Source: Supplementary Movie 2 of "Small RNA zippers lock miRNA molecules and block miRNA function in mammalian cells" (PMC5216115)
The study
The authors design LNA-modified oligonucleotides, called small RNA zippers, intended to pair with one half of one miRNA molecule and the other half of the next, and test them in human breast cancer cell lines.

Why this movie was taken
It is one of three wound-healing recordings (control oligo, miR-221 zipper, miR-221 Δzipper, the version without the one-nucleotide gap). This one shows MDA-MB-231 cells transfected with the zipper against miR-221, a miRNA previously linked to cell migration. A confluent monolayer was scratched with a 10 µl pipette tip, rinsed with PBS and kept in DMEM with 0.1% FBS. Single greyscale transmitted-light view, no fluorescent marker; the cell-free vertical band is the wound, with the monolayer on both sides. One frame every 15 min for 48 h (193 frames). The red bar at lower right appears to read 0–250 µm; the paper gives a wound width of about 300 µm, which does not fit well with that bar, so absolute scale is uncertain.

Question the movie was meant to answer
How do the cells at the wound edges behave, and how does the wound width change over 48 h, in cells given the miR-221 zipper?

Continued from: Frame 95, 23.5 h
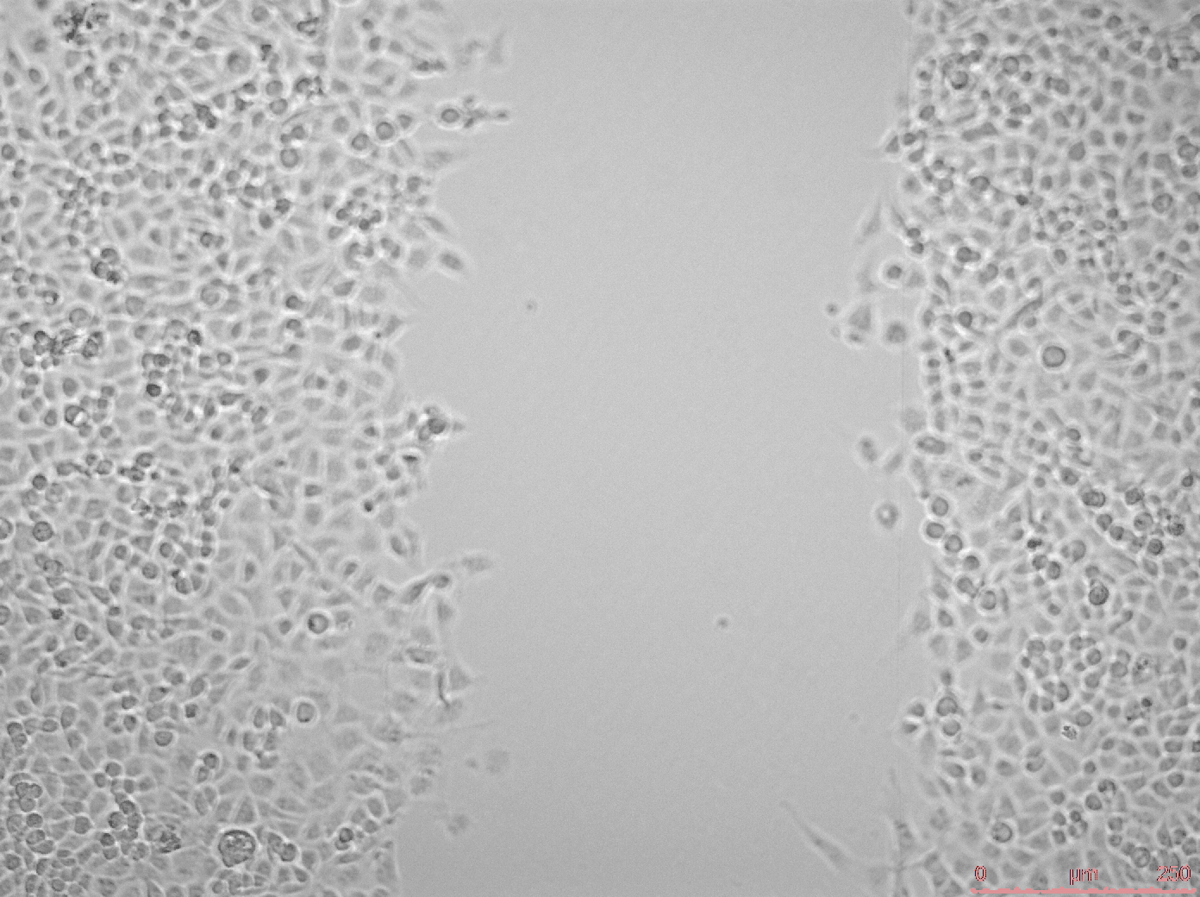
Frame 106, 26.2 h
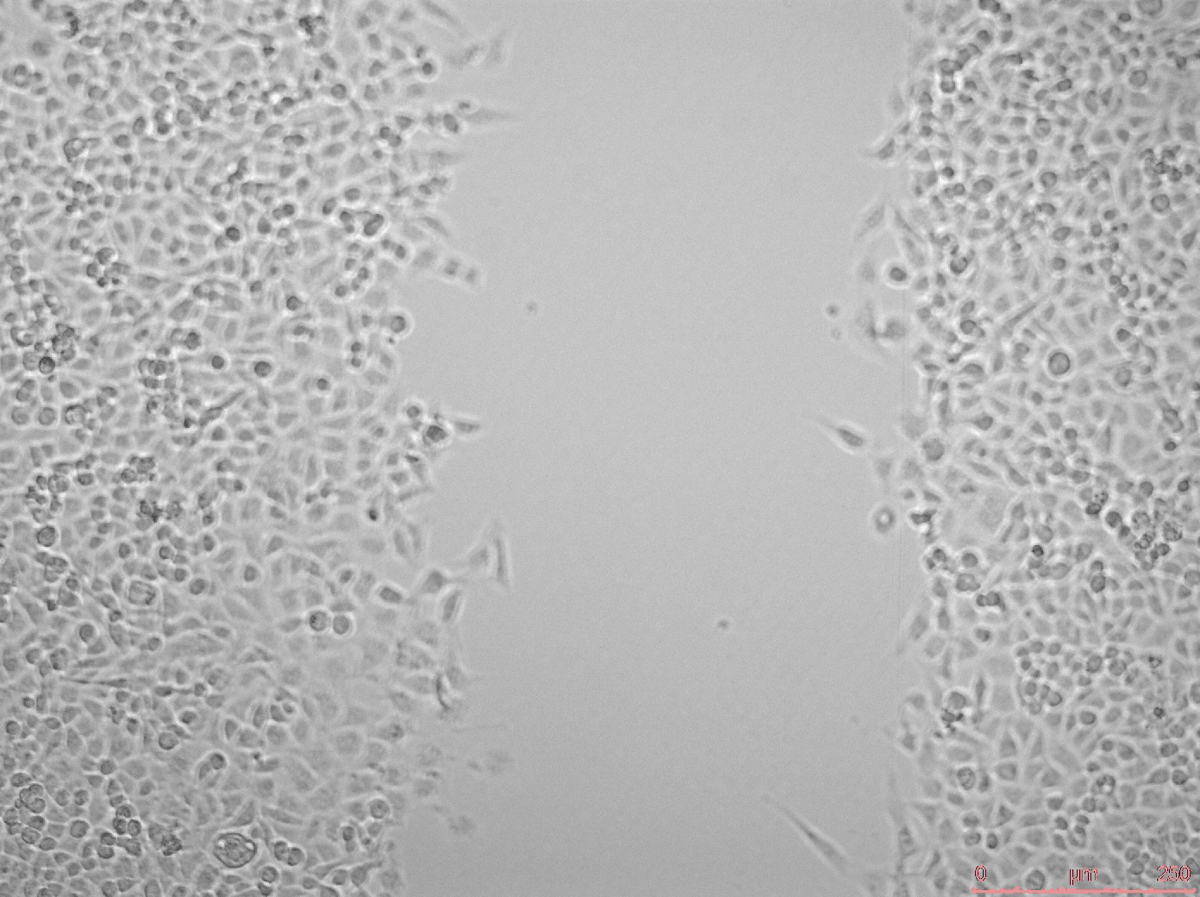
Individual edge cells are repolarising toward the gap, but this leadership is not shared by the sheets, so the average wound width barely changes. On the right margin, the isolated cell below the gap-facing pair turns from compact to a pointed spindle from about 24 h. Its tip then lengthens inward and its body follows by about a cell width, so protrusion, traction and rear retraction can still work together here. The gap-facing pair flattens into broad lamellae again, so its earlier contraction was reversible.

Division continues at the upper left edge. The cell that had rounded at the foot of the collapsed process cleaves by 24.8 h, and a pointed extension is already back in front of it by about 24.2 h, so the process was lost only briefly. Lower on the same edge, another cell rounds by 24 h and is two touching cells by 24.5–24.8 h.

On the right edge, two loosely attached round cells become irregular between about 24.8 and 26.2 h, one of them ending as a dense, angular body. This could be death or a disordered division; their outlines do not settle it. Restrained motility remains compatible with miR-221 inhibition, but low serum could also explain it.

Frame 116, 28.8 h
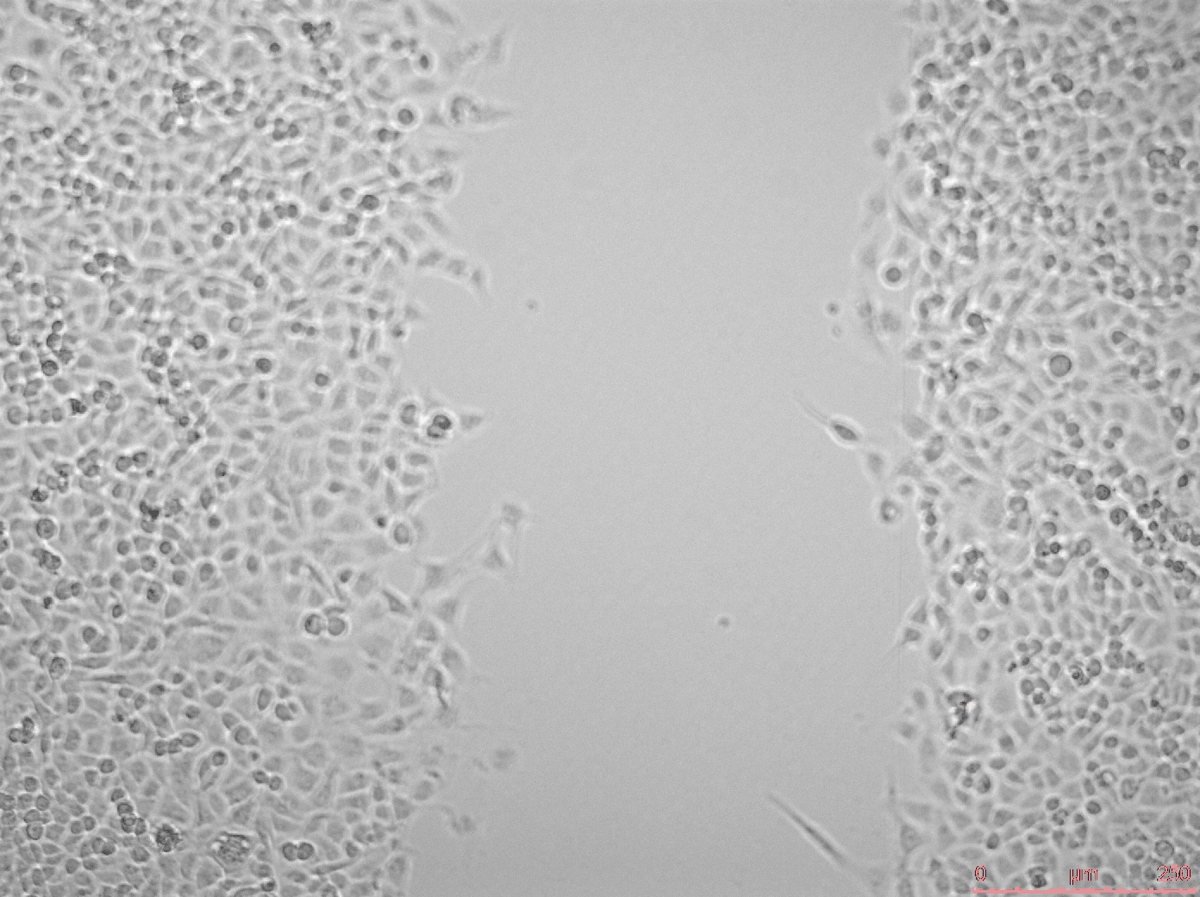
The edge cells extend and retract protrusions without the sheets following, so the wound width stays essentially unchanged. The isolated cell at the right margin shows this best: its leading process lengthens further into the gap, but the body gains much less than a cell length and becomes a compact oval, so its stronger advance before 26.2 h has slowed. Front extension has probably again outpaced traction or rear release. On the left margin, a forward cell reshapes from an upright wedge into a spread, pointed form by 28.0 h, gaining slightly. On the upper right, two pointed edge cells withdraw their tips into flat, compact discs by about 28 h, and a compact cell below them becomes a bright-rimmed sphere by 27.0–27.5 h, probably for mitosis. The long spindle low in the gap stays put.

Behind the lower left edge, the giant cell that had re-formed after its failed cleavage, already coarse and vacuolated, flattens and turns more granular by 28.8 h, probably dying. A left-edge cell has newly rounded, possibly for mitosis. The irregular cells on the right edge become small, compact round bodies by about 27 h and persist, which fits disordered division or poor attachment better than apoptosis. The zipper's contribution still needs the control.

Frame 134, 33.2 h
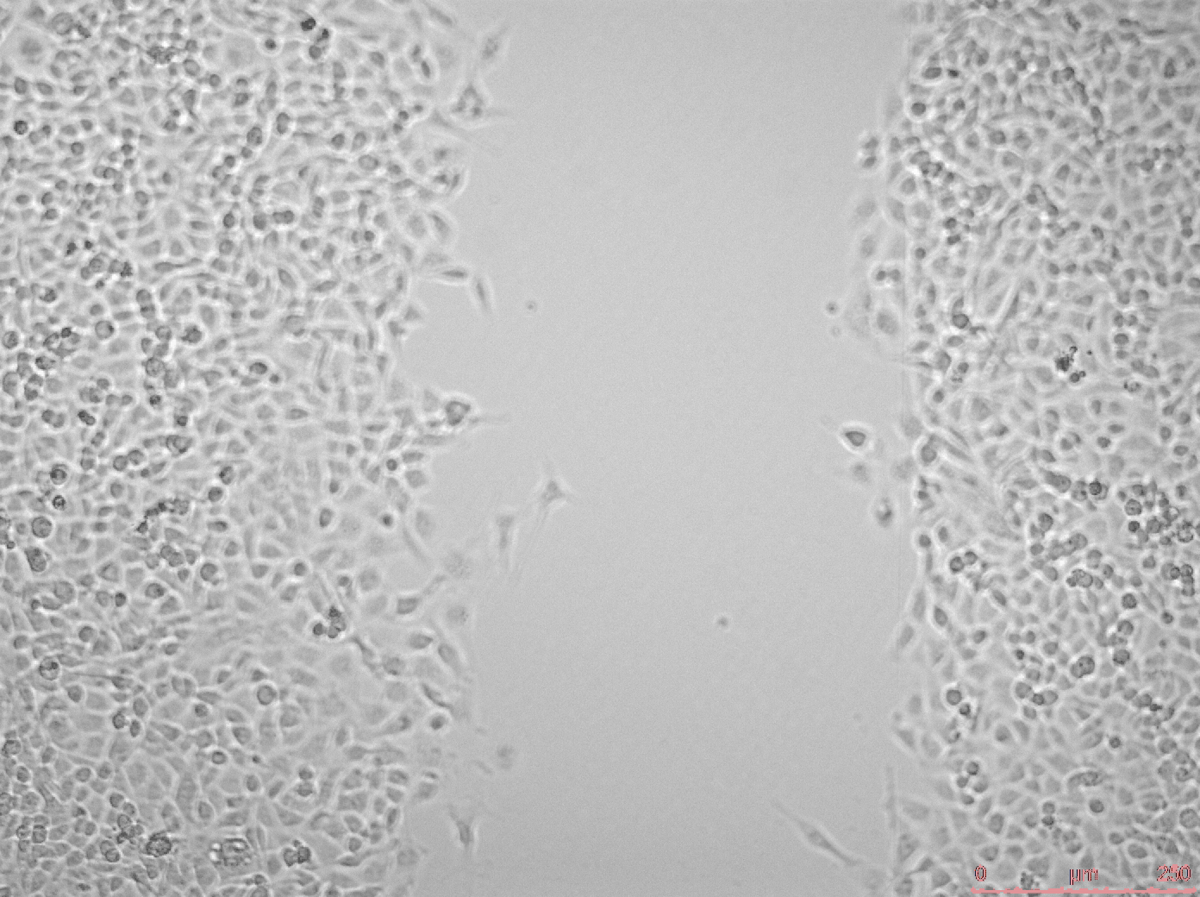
Two cells at the lower left margin have broken away from the sheet and now crawl as individuals. The strand tying this forward group to the sheet is lost between about 30 and 32 h. By 33.2 h the cells stand apart, the leader about a cell length deeper and spread into a star shape. Rear release and weak cell–cell adhesion thus permit escape, but the sheet does not follow, so average wound width barely changes.

The isolated right-margin cell does the opposite: its long process collapses between 29.5 and 30.2 h and its body stays compact and slightly farther back, probably because the front lost its grip.

The upper-right sphere becomes two touching cells at 29.5 h, confirming mitosis. One of the disc-like cells higher on that edge rounds by 31.0 h and becomes two by 31.8 h. Deep in the right sheet, a giant cell that has been round since about 13.5 h becomes lobed by 31.2–31.5 h, then shatters into dark fragments by 32.0 h, favouring apoptosis after a very long arrest over multipolar division.

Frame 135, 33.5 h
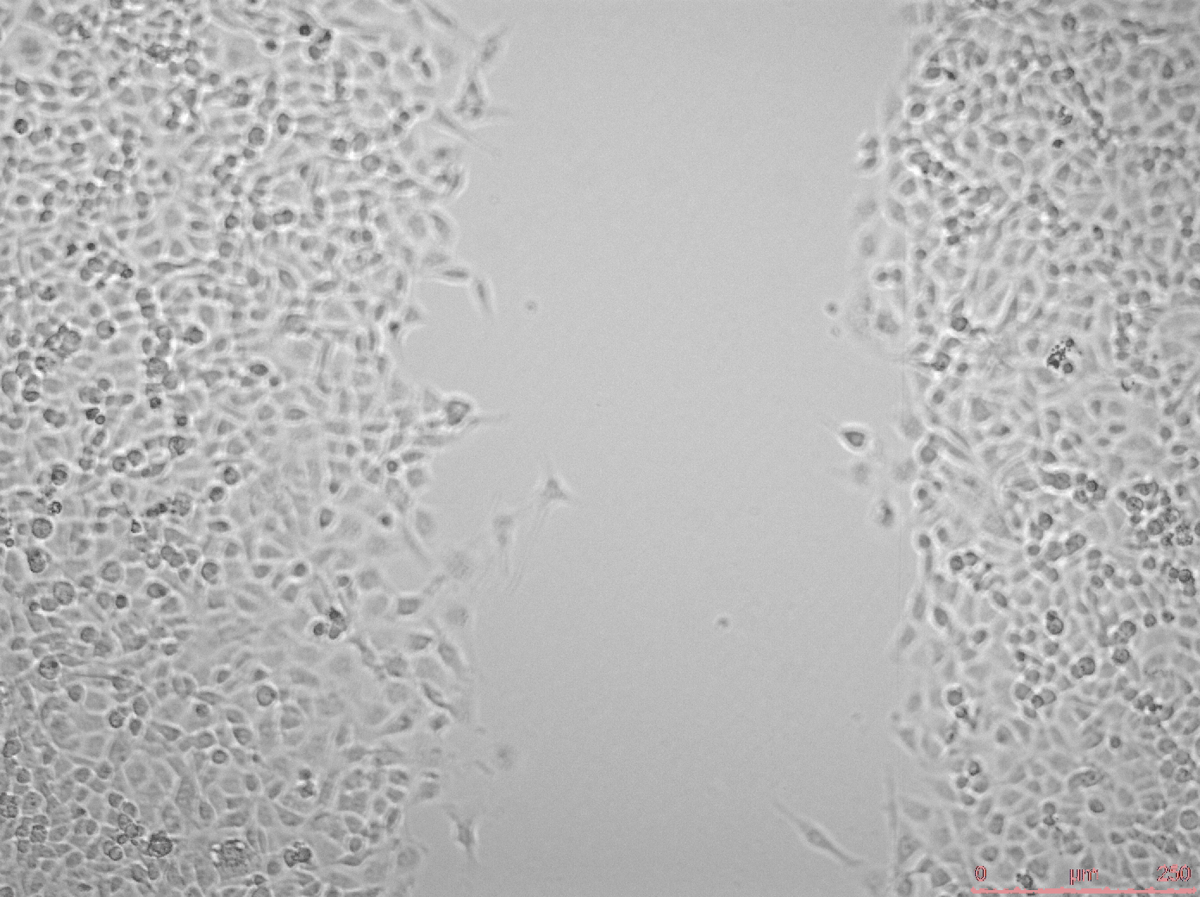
The cells barely move in this single 15-minute step, so the wound width is unchanged; what changes is mostly cell loss inside the right sheet. The giant cell that had shattered there does not re-form or respread: its dark fragments only loosen and rearrange into a cluster of smaller beads, which further supports apoptosis over multipolar division. Higher in the same sheet, two small dark bodies appear where no comparable ones were visible before. They could be a second cell condensing and fragmenting, or debris from the first that has drifted and settled; one frame cannot separate these.

Just inside the right margin, a cell becomes rounder and darker, possibly the start of mitotic rounding, but early death would look the same.

The escaped pair on the left remains separate and spread, and the isolated right-margin cell stays compact with only a thin, short process. Their continued attachment without net advance fits the earlier pattern of weakly sustained migration.

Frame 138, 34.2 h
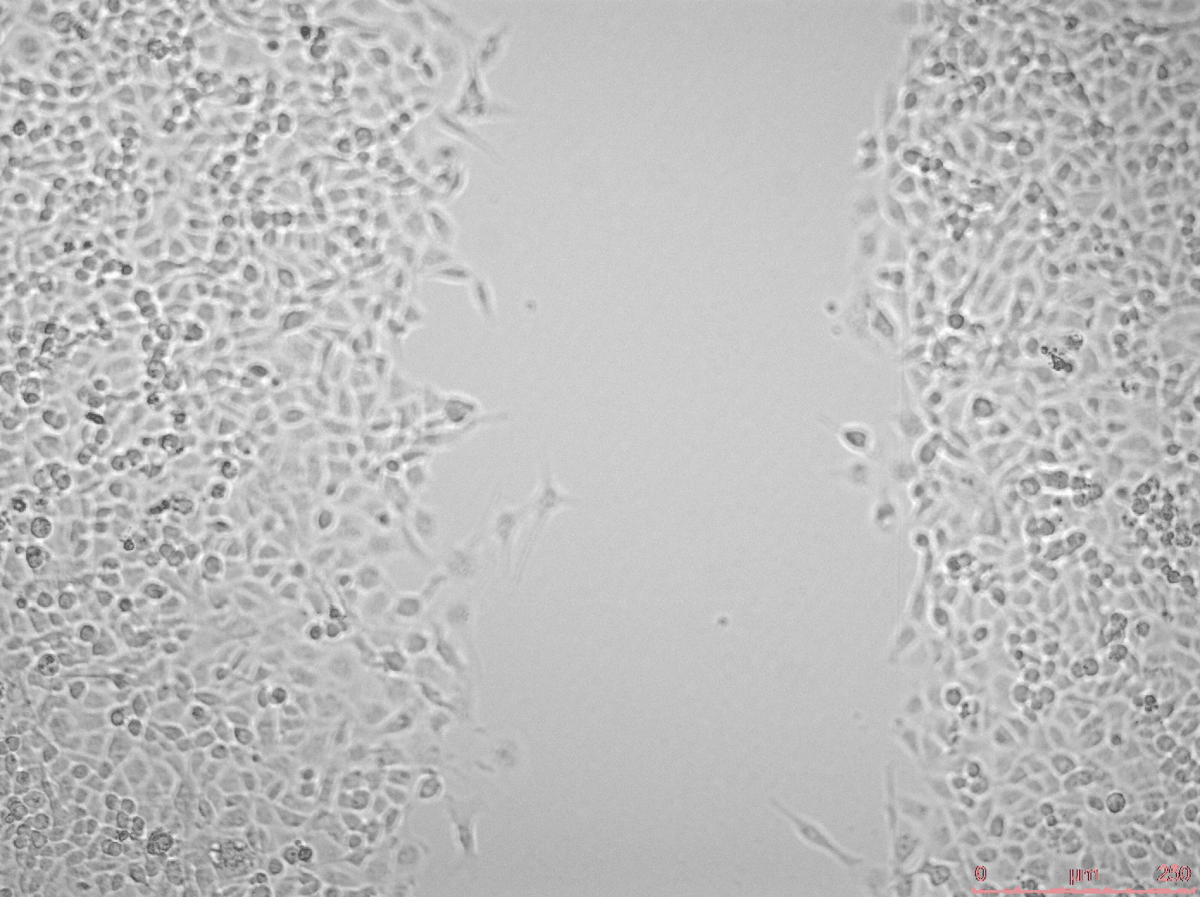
Dead-cell material is now moving loosely over the right sheet while the edge cells stay put, so the wound width is essentially unchanged. The shattered giant cell's fragments keep rearranging. The two small dark bodies seen higher in the sheet are gone by 33.8 h; a similar body lies nearer the cluster by then and nearer still at 34.0 h, with a pale clump beside the cluster by 34.2 h. This favours drifting debris over a second cell dying in place, although 15-minute sampling cannot prove identity.

Just inside the right margin, a polygonal cell rounds up by 34.0–34.2 h, and a lower-left edge cell also rounds by 33.8 h. Both are probably entering mitosis, but neither cleaves yet.

The gap-facing right-edge cell narrows to a spindle while a thin lamella remains ahead, suggesting contraction without forward pull. The escaped left pair likewise keeps long, thin processes without advancing, so persistent traction or rear release still appears limiting.

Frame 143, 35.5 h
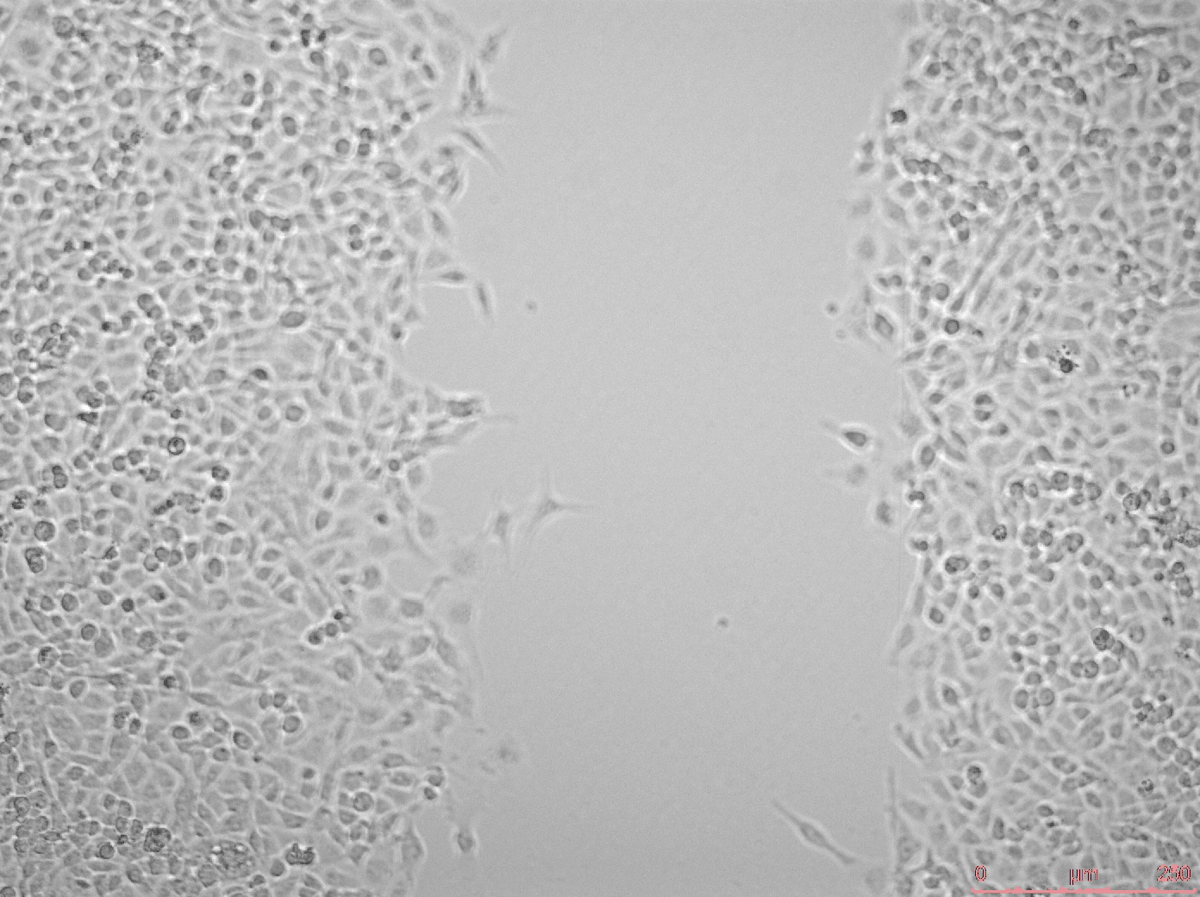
The cells at both margins complete divisions while migration stays stalled, so the wound width is essentially unchanged. Just inside the right margin, the cell that rounded by 34.0–34.2 h remains a smooth sphere through 35.0 h and is two touching daughters by 35.2 h. This confirms mitosis, with roughly an hour from rounding to cleavage, and rules out the early death left open at 33.5 h. The rounded lower-left edge cell is also replaced by two small bodies, very probably daughters. Low serum still permits division, but the daughters have not yet spread into the gap.

The escaped left pair remodels without travelling: the leader shortens its trailing process and extends a front process deeper into the wound, while its partner becomes more compact. Rear release therefore works here, pointing to weak forward traction as the likelier limit.

High on the right margin, a cell becomes round and dark by 35.2 h, either entering mitosis or dying. The shattered giant cell's fragments keep shifting without recovery.

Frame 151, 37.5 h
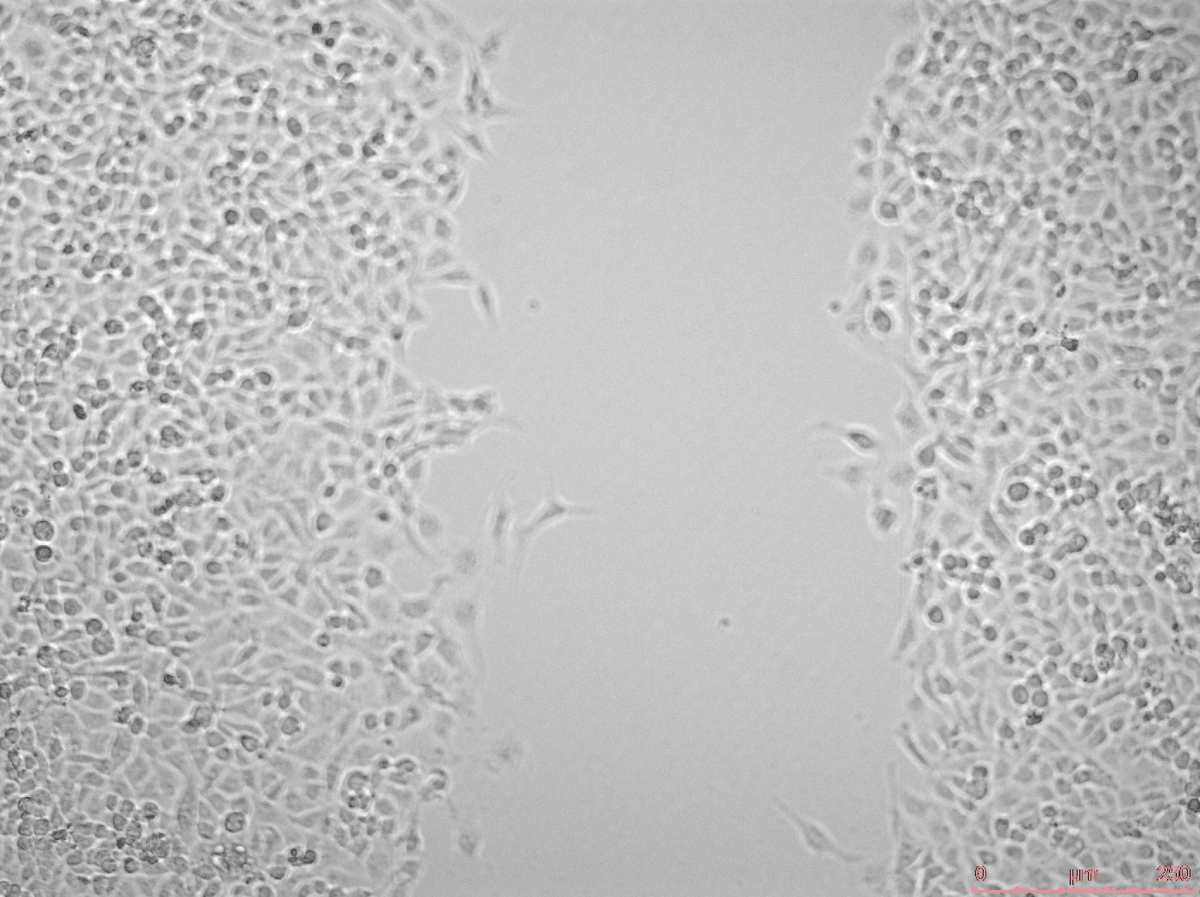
The edge cells can rebuild protrusions but still do not turn them into travel, so the wound width is essentially unchanged. The isolated right-margin cell shows this: its leading process, lost around 30 h, lengthens again into the gap from about 36.2 h while its body gains no ground. Its ability to polarise was therefore not lost, and weak forward traction or a firmly held rear remains the likelier limit. The escaped left pair stays attached and branched, but barely moves.

Rounding dominates at the right margin. The gap-facing cell draws in from a spindle to a bright-rimmed oval from about 36.5 h, and a cell higher on the edge rounds by 37.2–37.5 h. Both are probably entering mitosis, though neither has cleaved. The dark cell higher still loses its round shape by 36.8 h without a clear daughter pair, so its fate is unresolved.

Deeper in that sheet, a large cell rounds into a prominent sphere by 37.5 h, either entering mitosis or detaching. The shattered giant cell's fragments only regroup, consistent with death.

